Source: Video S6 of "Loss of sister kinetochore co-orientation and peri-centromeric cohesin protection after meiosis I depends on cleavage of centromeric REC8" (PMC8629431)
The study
The authors move spindle-chromosome complexes between mouse oocytes at different meiotic stages, and cut the cohesin subunit REC8 artificially, to study kinetochore orientation and the cohesion holding sister chromatids together.

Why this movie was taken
To test how specific a cutting tool is. A spindle with univalents (unpaired chromosomes, from a Rec8-Tev Mlh1(-/-) meiosis I oocyte) was transferred into a Rec8-Tev meiosis II oocyte containing its own dyads (pairs of joined sister chromatids). All REC8 carries TEV protease sites. Right panel, CCTEV: TEV protease fused to the CENP-C DNA-binding sequence, to target it to centromeres. Left panel, CCTEVC151A: catalytically dead control. Magenta, H2B-mCherry (chromosomes); green, CENPB-eGFP (marks kinetochores). Univalents and dyads have the same colours and are not labelled separately. Live confocal imaging; the general methods give 15 min intervals and 26 sections 2 µm apart. No clock or scale bar is visible in the frames supplied.

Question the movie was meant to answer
How do the chromosomes in the shared oocyte position themselves and behave over time with active or with dead protease?

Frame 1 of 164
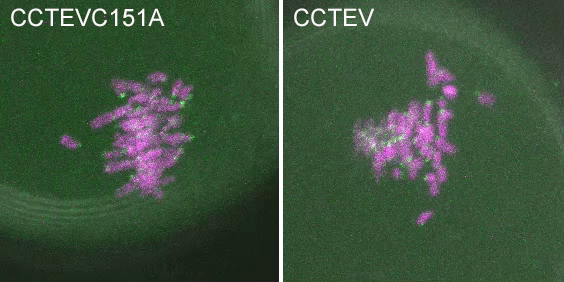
In each panel, a metaphase II oocyte holds two chromosome sets whose sister chromatids are tied together differently. Mouse chromosomes are telocentric, with the centromere at one end. The host's dyads lost arm REC8 at anaphase I; in other work, separase also cuts the REC8 within the centromere itself then, leaving the pericentromeric REC8 beside it to hold the sisters (PMC12436617). The transferred univalents, lacking MLH1-dependent crossovers, have no joined homologue but should keep all their REC8, including the centromeric REC8 that makes sister kinetochores face one pole. If CCTEV cuts only at the centromere, univalents should biorient while arm cohesion keeps their sisters paired, as seen in meiosis I oocytes (PMC3898714), and dyads should stay joined. If it cuts more widely, dyads should fall into chromatids. Dead protease should leave the univalents unable to biorient.

With dead protease, the chromosomes form one broad, plate-like assembly of H2B-positive rods lying roughly parallel. Several CENPB foci sit at outward-facing tips on both flanks, as if kinetochores are being pulled toward opposite poles, although the spindle is unlabelled. One chromosome lies apart, its focus facing the group. With active protease, the group is less orderly: CENPB foci lie among the chromosomes and a few bodies sit outside. Incomplete congression after transfer or early loss of cohesion could explain this, and one frame cannot separate them. Overlap also prevents me from assigning most bodies as univalents, dyads or single chromatids.

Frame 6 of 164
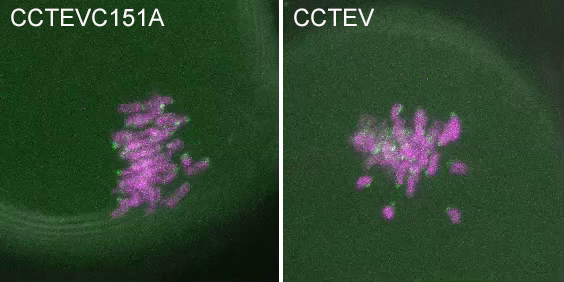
The chromosomes in both oocytes are still being repositioned, presumably by kinetochore microtubules, and the dead-protease set makes the more orderly plate. There, the rods now stack nearly parallel with CENPB foci along both flanks. The earlier outlier is no longer separate and may have joined the plate, while a chromosome or two stick out on the opposite flank. Dyads should align like this, but a plate holding nearly all the chromosomes means that the univalents are probably also kept near the equator for now.

With active CCTEV, the main group has drawn together, with rods radiating from it, and four small bodies lie outside it. Each carries a CENPB focus on the side facing the group, as expected if its kinetochores are pulled inward from one side only. Univalents whose sister kinetochores are still fused would do this, as would chromatids freed from dyads, but the bodies are about as large and bright in H2B as the control's outlier was, so nothing marks them as half-chromosomes. One large body at the group's edge has foci at both ends, perhaps a univalent whose sister centromeres have parted while its arms hold, or two overlapping chromosomes. I could not follow individual chromosomes across this jump, so no splitting was actually seen.

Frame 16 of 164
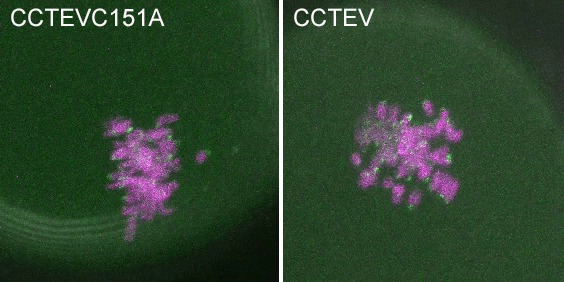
The active-protease chromosomes do not hold their alignment, as expected if some cannot yet sustain balanced opposing pulls. They first drew into a stack of nearly parallel rods, some with CENPB foci at their ends, and the four outlying bodies were no longer separate. By the next distinct time point the array had loosened into short bodies around a crowded centre, some with foci facing inward and others outward. Univalents that still face one pole, or single chromatids, could produce this disorder by shuttling between poles, but spindle rotation could also foreshorten intact rods, and no splitting can be followed.

With dead protease, the plate persists while individual chromosomes move in and out of it. One rod appeared beyond one flank and then was no longer separate; now a small body with a CENPB focus lies off the other. Uncongressed chromosomes thus occur without cleavage, so outliers alone do not show lost cohesion. Intact univalents, which should be unable to biorient, are the likeliest to leave the plate.

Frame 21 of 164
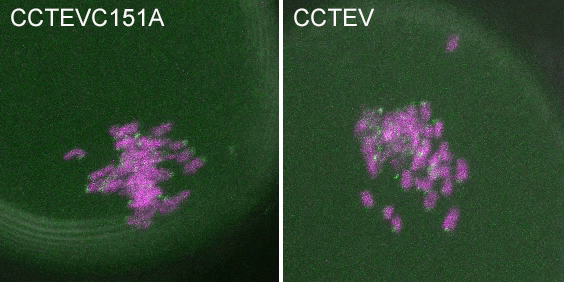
With active CCTEV, chromosomes now spread along one axis, as expected if some kinetochores are pulled toward a single pole without a sister pulling back. In one step between distinct time points, one side of the crowded array opens into short, mostly separate rods roughly parallel to that axis, while most chromosomes stay in a connected mass. One body lies far out near the cortex and four lie well beyond the opposite side. At least two of those four carry a CENPB focus at their outer end, so their kinetochores probably lead poleward. This fits real movement better than foreshortening alone. It does not show what moved: in other oocytes both intact univalents and free chromatids travel from one end of the spindle to the other (PMC3898714). I saw no pair separate.

With dead protease, the small outlier is no longer separate and a longer rod now lies off the opposite flank. More rods project from both flanks, several with CENPB foci near their outer tips, yet a dense central plate remains. The univalents may be poorly bioriented, making them the likelier wanderers here, but their identity is unproven.

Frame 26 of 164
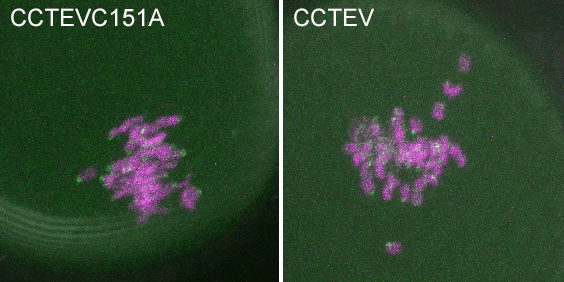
With active CCTEV, the chromosomes are shuttling rather than completing a one-way segregation. Across a single step between distinct time points, the scatter partly reverses: of the four bodies beyond the side away from the nearby cortex, only one lies outside now, and its CENPB focus faces the group. On the cortex side, three bodies are strung out in a line where there had been one. The rest have gathered into a broad, irregular array of short rods. Univalents whose fused sister kinetochores lose and regain attachment to alternate poles would behave this way, and so would free chromatids; identities cannot be followed across the jump. One strung-out body is V-shaped, perhaps a joined pair splayed at one end or simply two neighbours touching.

With dead protease, the plate becomes more compact again as fewer rods project from its flanks. A small outlier remains, its CENPB focus facing away from the plate, consistent with a poleward pull. A dense core thus persists despite similar local wandering. It shows that the control's univalents are not yet leaving the equator in number; it does not by itself report cohesion.

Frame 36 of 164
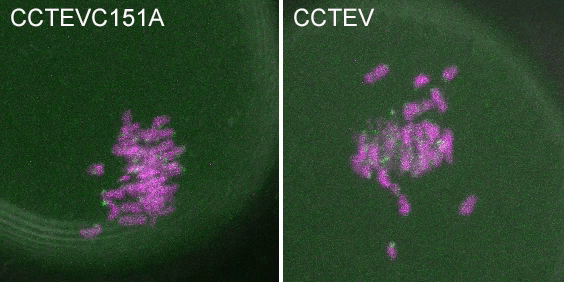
With active CCTEV, the chromosomes may be sorting into two behaviours: some can align and others cannot stay aligned. Over two steps between distinct time points, bodies first spread beyond the cortex side, then the rest regroup into a compact band of nearly parallel rods, while outliers lie on both sides, some strung in short chains. Dyads, together with any univalents whose sister kinetochores have already parted, would form such a band, and univalents still fused at the centromere would wander around it. Freed chromatids could wander too, but sizes and overlap do not let me assign the bodies. One far outlier, probably the same body throughout, keeps its CENPB focus toward the group, as expected if its kinetochores are tethered to the nearer pole from behind.

With dead protease, the plate endures with its rods stacked more regularly, and just two bodies lie clearly outside. The control's univalents, although presumably unable to biorient, are still mostly near the equator, so the contrast at this stage is the number and spread of outliers in the active oocyte.

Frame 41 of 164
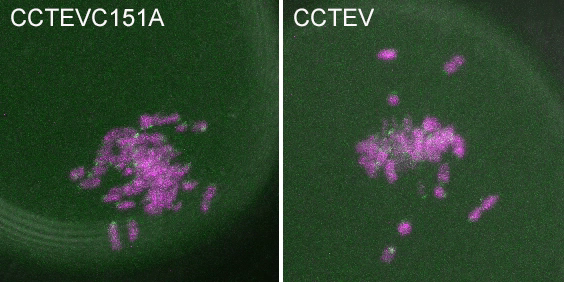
With dead protease, the chromosomes abruptly lose their orderly plate, as expected if intact centromeric cohesion keeps univalents facing one pole so that their alignment is unstable. In one step between distinct time points, the stack of parallel rods opens into a looser, curved mass with rods in mixed orientations, and about five bodies lie outside where there had been two. A pair of parallel rods now lies toward the nearby cortex, the clearer CENPB focus at the end facing the group, and others are separate on different sides. Spindle rotation could also explain part of the altered view.

With active CCTEV, the central chromosomes tighten into a narrower band while about eight bodies lie scattered on both sides, several farther out, the widest spread in this oocyte so far. This strengthens the idea of an aligning group surrounded by chromosomes that cannot yet align. The outliers are mostly as large and bright in H2B as the control's, and some are two-lobed, so most look more like still-joined chromosomes than single chromatids, though chance neighbours are possible.

The number and spread of outliers is a weaker contrast than before, since the control now scatters too.

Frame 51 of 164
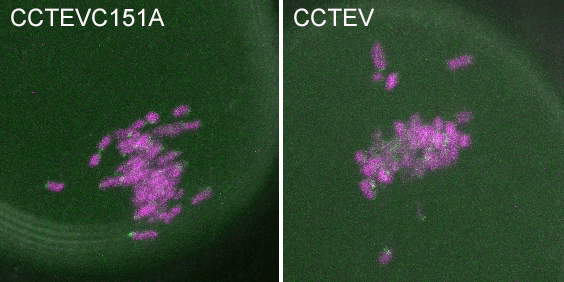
With dead protease, the chromosomes only partly restore their order: the core regains parallel rods, but the outliers do not return. In the first of two steps, the loose mass becomes a dense array of mostly parallel rods, with CENPB foci at several outer tips and four or five rods lying apart. It then stretches and tilts, with single rods off both flanks and both ends, and the overall spread stays as wide as when the plate broke up. Repeated loss and partial recovery fits univalents that are pulled off by one pole and return, though spindle rotation could contribute.

With active CCTEV, the central band endures as it tilts and widens, while most outliers on the side away from the cortex are no longer separate, having probably rejoined it. The far outlier there remains, its CENPB focus first turned sideways and then toward the group again, while bodies also stay far out on the cortex side. A thin, dim extension tipped by a CENPB focus first projects from the band toward the cortex; then a similar dim sliver lies apart on the other side, its focus outermost. Both hold far less H2B than one chromosome, so they may be stretched centromeric ends or chromosomes partly outside the imaged volume. Outlier numbers are now similar in the two oocytes; no separation of sisters is visible.

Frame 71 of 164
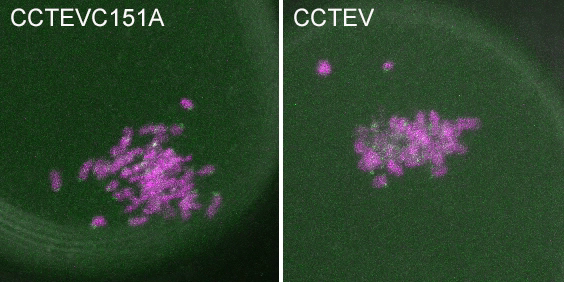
The active-CCTEV chromosomes are consolidating into a persistent band, while the control array again loses order. With active protease, the two bodies beyond the side away from the cortex are gone within one step, and cortex-side bodies dwindle until two remain far out, one a full-sized chromosome and one with roughly half as much H2B or less. The missing bodies may have rejoined the band or left the imaged volume. Dyads, and univalents whose kinetochores have parted while arm cohesion holds, could sustain this band. Free chromatids made by cutting all REC8 in meiosis I oocytes did not congress to a plate (PMC3898714), which makes a band of chromatids unlikely, though a kinetochore attached to both poles can hold one there.

With dead protease, rods keep leaving and re-entering a dense core, which in the last step loosens into mixed orientations. Two rods briefly form a V near the cortex with a CENPB focus at its apex, as expected of a dyad joined only near its centromeres, though chance neighbours are possible. The control now has more outliers, so outliers here cannot be a sign of cleavage; intact univalents are the likelier source.

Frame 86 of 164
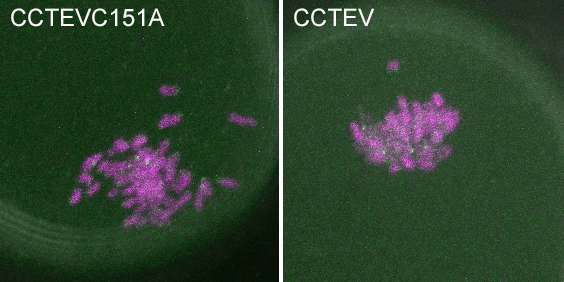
The two oocytes now show the contrast expected from centromere-specific cutting: the chromosomes stay together with active CCTEV and scatter with dead protease. In the control, rods spread to both sides over two steps, some nearing the cortex, then partly regather around a dense core with several still far out. Intact univalents keep their sister kinetochores fused through centromeric cohesion, face a single pole and would wander in this way, whereas the dyads should stay near the core.

With active CCTEV, cutting centromeric REC8 would let univalent sister kinetochores part and biorient while arm cohesion holds. That would explain the band, which tilts and broadens but endures as the larger outlier disappears, probably into one end of it, leaving one small body almost stationary. That body has about half the H2B of a typical isolated chromosome, so it could be a single chromatid, a short chromosome or a rod seen end-on. If few chromatids are free, the dyads have probably kept their pericentromeric REC8. CENPB foci in the crowded band cannot show sister orientation.

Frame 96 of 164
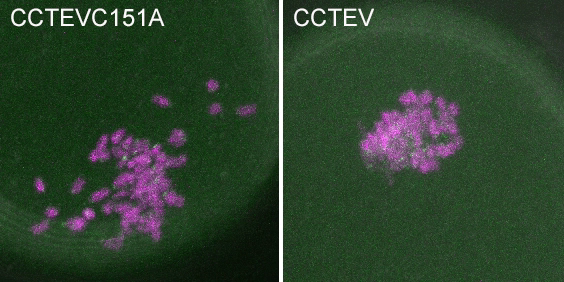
With dead protease, chromosomes keep leaving the core for both sides, as expected if intact univalents present fused sister kinetochores to one pole at a time. Over two steps, outliers first spread on both flanks. Then about half a dozen lie toward the nearby cortex and four stay far out on the opposite side, while the remaining core forms a ragged band across the line between these groups. The band may hold the bioriented dyads and the outliers univalents near the poles, though several outliers look short, and rods seen end-on cannot be told from chromatids.

With active CCTEV, the last small outlier first appears at the band's edge and is then no longer separate, so it probably congressed; it was not permanently stranded. The group rounds up, with short bodies around a small gap, suggesting a plate tilted toward an end-on view. Such a tilt could hide outliers along the spindle axis, so the apparent cohesion of this group is now less secure evidence of biorientation. No sister pair visibly separates in either oocyte.

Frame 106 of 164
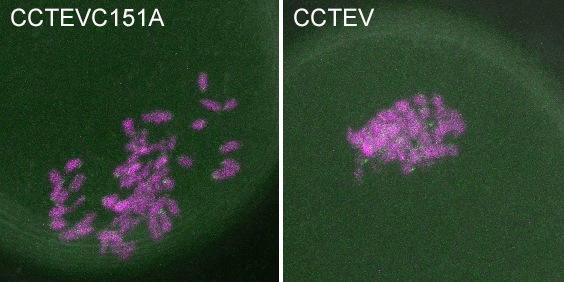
With dead protease, the chromosomes are now distributed in three populations, which strengthens the idea that some cannot biorient although their cohesion is uncut. Outliers first multiply on both sides of the core. Then those toward the nearby cortex gather into a curved row, separated from the ragged central band by a nearly clear gap, while about half a dozen stay far out on the opposite side. Univalents whose fused sister kinetochores face one pole would probably collect near the poles like this, leaving bioriented dyads in the band. However, one far outlier briefly forms a V with CENPB signal near its apex, as a dyad joined only near its centromeres would, so the outliers may not all be univalents.

With active CCTEV, the group elongates again and no distant outliers appear. A narrow gap persists inside it, with CENPB foci around the gap and rod tips outward, as in a plate seen partly along the spindle axis. Outliers along that axis could therefore still be hidden. A small, dim projection with a nearby CENPB focus extends from one end, but no sisters visibly separate.

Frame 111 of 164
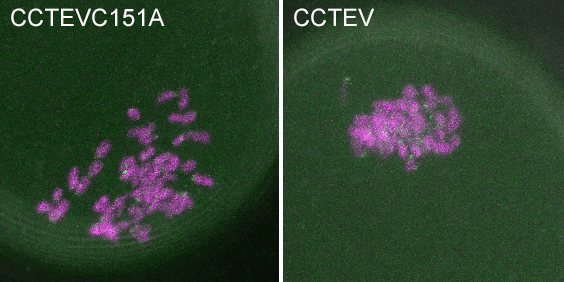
With dead protease, the chromosomes keep their three-part distribution while individual members are redistributed, as expected if intact univalents repeatedly lose and regain attachment to one pole or the other. In a single step, the curved row near the cortex breaks into smaller clusters, one a V of two rods, and the far outliers on the opposite side move closer to the core. The core itself becomes a thicker, less band-like mass, so spindle rotation may account for part of the change.

With active CCTEV, the main group stays together, but a thin, dim body now lies apart on the side toward the nearby cortex, with a CENPB focus at its outer end, as if its kinetochore leads poleward. The small projection on the opposite side is gone, so the same body may have crossed over. It holds only about a fifth of the H2B of a typical isolated chromosome, less than the half expected of a single chromatid, so it is more likely a chromosome at the edge of the imaged volume or a thinly stretched end, although a small chromatid remains possible. Even so, one stray beside an otherwise cohesive group argues against widespread separation of the dyads.

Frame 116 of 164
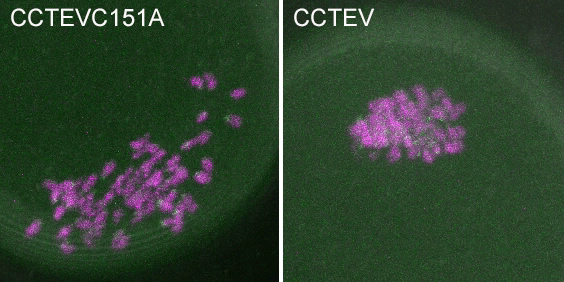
With dead protease, the chromosomes stretch out again along one axis, consistent with intact univalents whose fused sister kinetochores are pulled toward a single pole and cannot balance there. In one step between distinct time points, the core opens into separate rods, many of them parallel to that axis. The outliers that had moved closer to the core reverse, and about five small bodies now lie well beyond it. On the other side, the small clusters merge into a ragged mass of rods near the cortex. At least one far body has its CENPB focus facing the group, so it may have overshot the pole and be tethered from behind. Rotation or stretching of the unlabelled spindle could contribute.

With active CCTEV, the group stays compact and its short bodies fringe one edge. The thin stray is no longer visible, so it either rejoined or left the imaged volume. That weakens the case for a lasting freed chromatid, and no sisters visibly separate.

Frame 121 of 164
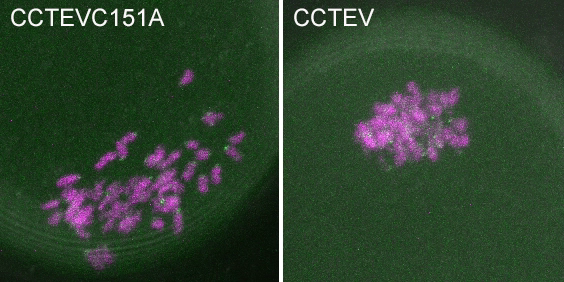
With dead protease, chromosomes continue to move on and off the spindle axis without settling, as expected if intact univalents keep losing and regaining attachment to one pole. In one step, the far outliers thin out: two bodies remain well beyond the core, while others lie closer to it, some probably having moved back. The core draws into a ragged array along the cortex, and several rods now lie separately on the side facing the oocyte interior. Spindle rotation may contribute. Two rods form a V with a CENPB focus near the apex, again resembling a dyad joined near its centromeres, so some wanderers may not be univalents. A dim, diffuse H2B mass now sits at or beyond the cortex. A similarly dim, rounded body already lay at the cortical edge of the array, so this may be one or a few chromosomes at the edge of the imaged volume; first polar body chromatin is the other possibility.

With active CCTEV, the group stays together, although short bodies at one end separate slightly around several CENPB foci. No distant outlier appears, which still argues against widespread release of free chromatids.

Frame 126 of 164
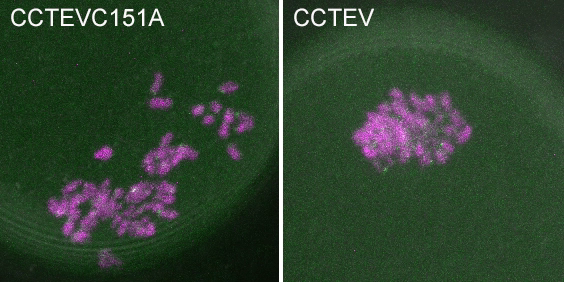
With dead protease, the chromosomes separate into groups again, probably because intact univalents, with fused sister kinetochores, are repeatedly captured by one pole. In a single step between distinct time points, the bodies far beyond the core rise from two to about nine, while most other chromosomes gather into a broad mass near the cortex. A smaller cluster of rods and one lone body lie between them. This unequal, reversible partition does not look like anaphase. No distinct central band remains, so I can no longer say where bioriented dyads would be; several far bodies are short, but could be rods seen end-on. The diffuse H2B mass at the cortex stays apart but shrinks by about a third and dims, as an object drifting out of the imaged volume would, so its identity stays open.

With active CCTEV, the group closes the slight separation at one end and remains compact, with CENPB foci along one edge and no outlier. Arm cohesion holding biorienting univalents remains plausible, but crowding hides the sister pairs, so the dyads' state is unresolved.

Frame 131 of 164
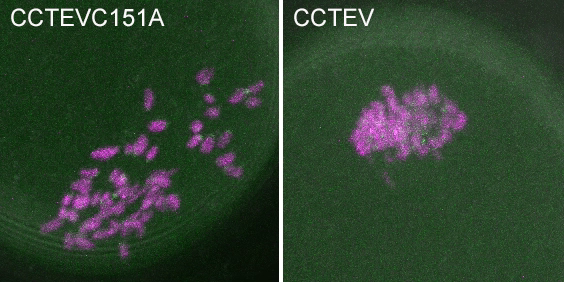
With dead protease, the chromosomes are drawn out along the spindle's probable long axis again, consistent with intact univalents whose fused sister kinetochores are pulled to one pole. In one step between distinct time points, the small cluster between the two groups breaks into separate rods, and the mass near the cortex loosens into rods mostly pointing obliquely toward the far group. That group now has about a dozen bodies, some in pairs or short chains with CENPB signal at their contacts, so they could be joined sisters or neighbours gathered at a pole. The diffuse H2B mass at the cortex is reduced to a small compact body nearby. Such rapid change suits a chromosome moving through the edge of the imaged volume better than polar body chromatin.

With active CCTEV, the main group stays together, but a thin, dim body lies apart on its interior side, near where a CENPB focus marked its edge. It holds about a quarter of a typical chromosome's H2B, so it may be a stretched end or an incompletely imaged chromosome as easily as a loose chromatid. Widespread release remains unsupported.

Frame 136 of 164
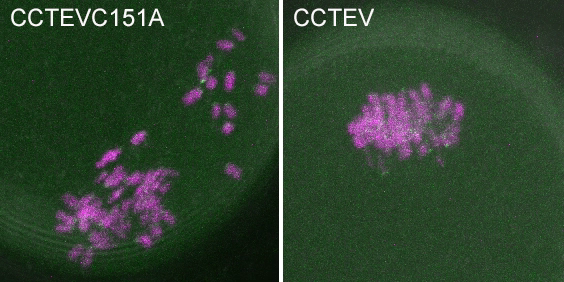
With dead protease, the chromosomes pull apart into two groups again, consistent with intact univalents whose fused sister kinetochores each follow a single pole. In one step between distinct time points, most of the dozen or so far bodies shift farther from the core and spread out, while the loosened rods near the cortex clump into a dense, irregular mass. Two rods point across the widened gap, roughly along the line joining the groups. A CENPB focus sits where several far bodies meet, which fits kinetochores gathered near a pole, though spindle elongation or rotation could also spread the group.

With active CCTEV, the main group becomes more orderly, with many rods side by side across the band, as expected of univalents biorienting while arm cohesion holds. The separate stray is gone, but thin, dim bodies now fringe the interior edge, some with CENPB foci near their outer ends. These could be a few chromatids or chromosome ends stretched poleward; no sisters visibly separate.

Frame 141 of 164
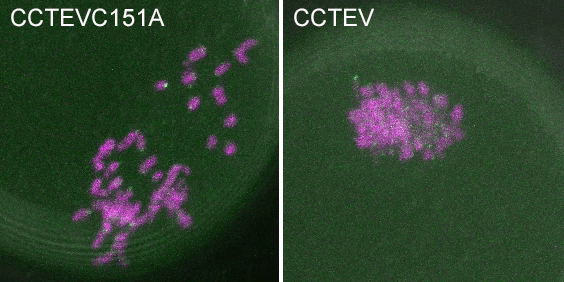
With dead protease, the chromosomes near the cortex lose their clumped arrangement while the far group stays apart, still consistent with intact univalents whose fused sister kinetochores cannot hold balanced attachments. In one step between distinct time points, the dense mass opens into scattered rods and crooked chains around cleared spaces. About ten far bodies remain, now mostly separate. One has a strong CENPB focus facing the rest of the far group, while another's faces the core, so their kinetochores no longer share an obvious pole; my reading of kinetochores gathered near a pole is less secure. Two rods again form a V with CENPB signal near its apex, perhaps a dyad joined near its centromeres.

With active CCTEV, the group stays compact but its side-by-side order fades, probably partly through tilt. The interior fringe largely disappears, and a CENPB focus with very faint H2B now sits beyond the cortex-facing edge. It could be a loose chromatid or a centromere stretched poleward; widespread release remains unsupported.

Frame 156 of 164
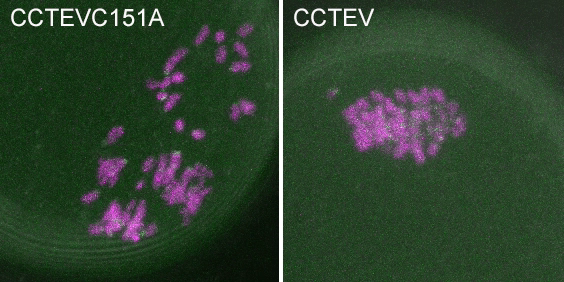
With dead protease, chromosomes keep being exchanged between the two groups, as expected if intact univalents with fused sister kinetochores follow one pole, detach and are recaptured. Over three steps, rods first enter the gap, one apparently a pair end to end. The gap then clears except for two small bodies, and two still lie there at the end, with about a dozen beyond. The chromosomes near the cortex divide into several clumps, some of parallel rods, without restoring a central plate. One curved far body briefly has a CENPB focus near its middle, consistent with a dyad joined near its centromeres and splayed at its arms, though touching neighbours could look alike.

With active CCTEV, the main group stays together. Thin, dim extensions, one with faint CENPB signal near its tip, project toward the oocyte interior, then shorten or disappear. A small, dim body later lies apart toward the cortex, its focus on the cortex-facing side. These strays hold a third or less of a typical chromosome's H2B, so stretched ends or partly imaged chromosomes explain them at least as well as loose chromatids. I cannot tell whether the same body returns, and no sisters visibly separate.

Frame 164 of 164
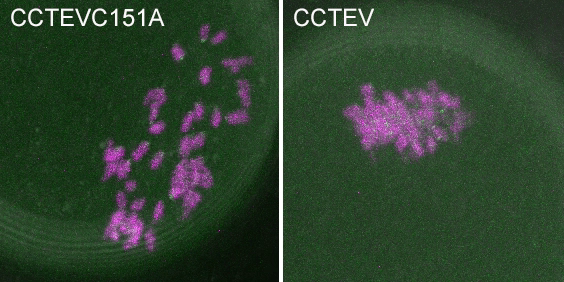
With dead protease, the chromosomes finish dispersed, as expected if intact univalents with fused sister kinetochores cannot keep balanced attachments. In a single step, followed by no further visible change, rods refill the gap, so the two groups become a nearly continuous scatter from the cortex to the far bodies. This reversal supports exchange between poles and again argues against anaphase. Two rods near the inner clump carry CENPB foci at the ends facing the far group, while a cortical clump has one facing the other way, consistent with pulls toward different poles.

With active CCTEV, the chromosomes remain one compact group to the end. The dim stray is gone and a short projection now rises from that end, so it may have rejoined. This lasting contrast best fits cleavage of centromeric REC8 letting univalents biorient while arm cohesion holds, as the same kind of tool did in meiosis I oocytes (PMC3898714), and dyads keeping pericentromeric cohesion. It remains an inference: crowding hides sister pairs, and a few aligned single chromatids are not excluded.

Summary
Each oocyte pools host dyads, whose sisters are held by pericentromeric REC8, with univalents, which should also keep arm and centromeric REC8. Microtubules align a chromosome stably only if its sister kinetochores face opposite poles. Intact univalents present fused sister kinetochores to one pole and shuttle along the spindle (PMC3898714).

The movie has no clock. It holds 33 distinct time points, each lasting about five frames, so at 15 min intervals it spans 8 h.

With dead protease, the chromosomes began as a plate with only one or two outliers (frames 1–36). The plate broke up at 41 and only its core regained some order (46–51). Chromosomes then scattered to both sides (76–106; about 4–5 h), and split and remixed without anaphase (126–164). Their overall spread grew about 1.6-fold, with a peak near 1.8-fold at 136.

With active CCTEV, they drew together at frame 11, scattered (21–56, widest at 41), formed a band with few outliers by frame 71 (3.5 h), and stayed compact from 96 (4.75 h), apart from dim strays. The spread fell by about a third from its peak and then stayed flat. The early outliers were about as large and bright in H2B as the control's, so most were probably univalents not yet able to biorient, not freed chromatids.

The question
Partly. The movie clearly shows different positioning: with active protease, chromosomes move from scatter (frames 21–56) to a lasting compact group (96–164). With dead protease, they move from a plate (1–36) to persistent dispersal (81–164). This best fits CCTEV cutting centromeric REC8, which lets univalents biorient, while arm cohesion and the dyads' pericentromeric cohesion survive. The same kind of tool split univalent sister kinetochores and let them congress in meiosis I oocytes without visible effect on arm cohesion, whereas chromatids made by unrestricted TEV did not congress (PMC3898714). The lack of late scatter or visible sister separation therefore supports specificity.

The movie does not prove it. Univalents and dyads look alike, crowding hides sister kinetochores, the spindle is unlabelled, and a few aligned single chromatids are not excluded. It shows one oocyte per condition.

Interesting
1. The control's plate was orderly early and dispersed only later (frames 36, 96 and 126), although its univalents should never biorient. They may first hold imperfect attachments that error correction slowly converts to one pole, or the spindle may elongate or deteriorate. The change is clear; its cause is uncertain. Label tubulin, measure spindle length and test Aurora B/C inhibition.

2. Active-protease chromosomes congressed gradually, and the last outlier joined the group at frames 91–96. The delay could reflect protease accumulation, REC8 cleavage or slow attachment correction. I am confident of the congression, but not of its cause. Express CCTEV at different times, follow REC8 at centromeres, and mark the univalents separately to measure sister kinetochore distance.

3. Dim slivers, several tipped by a CENPB focus, appeared beside the active group from frames 46–56 and again near 111, 131, 146 and 156. They held about a third or less of a typical chromosome's H2B, less than the half expected of a chromatid, so stretched centromeric ends or chromosomes partly outside the imaged volume are at least as likely as loose chromatids. My confidence is low. Make chromosome spreads at matched times, count single chromatids and stain pericentromeric REC8.

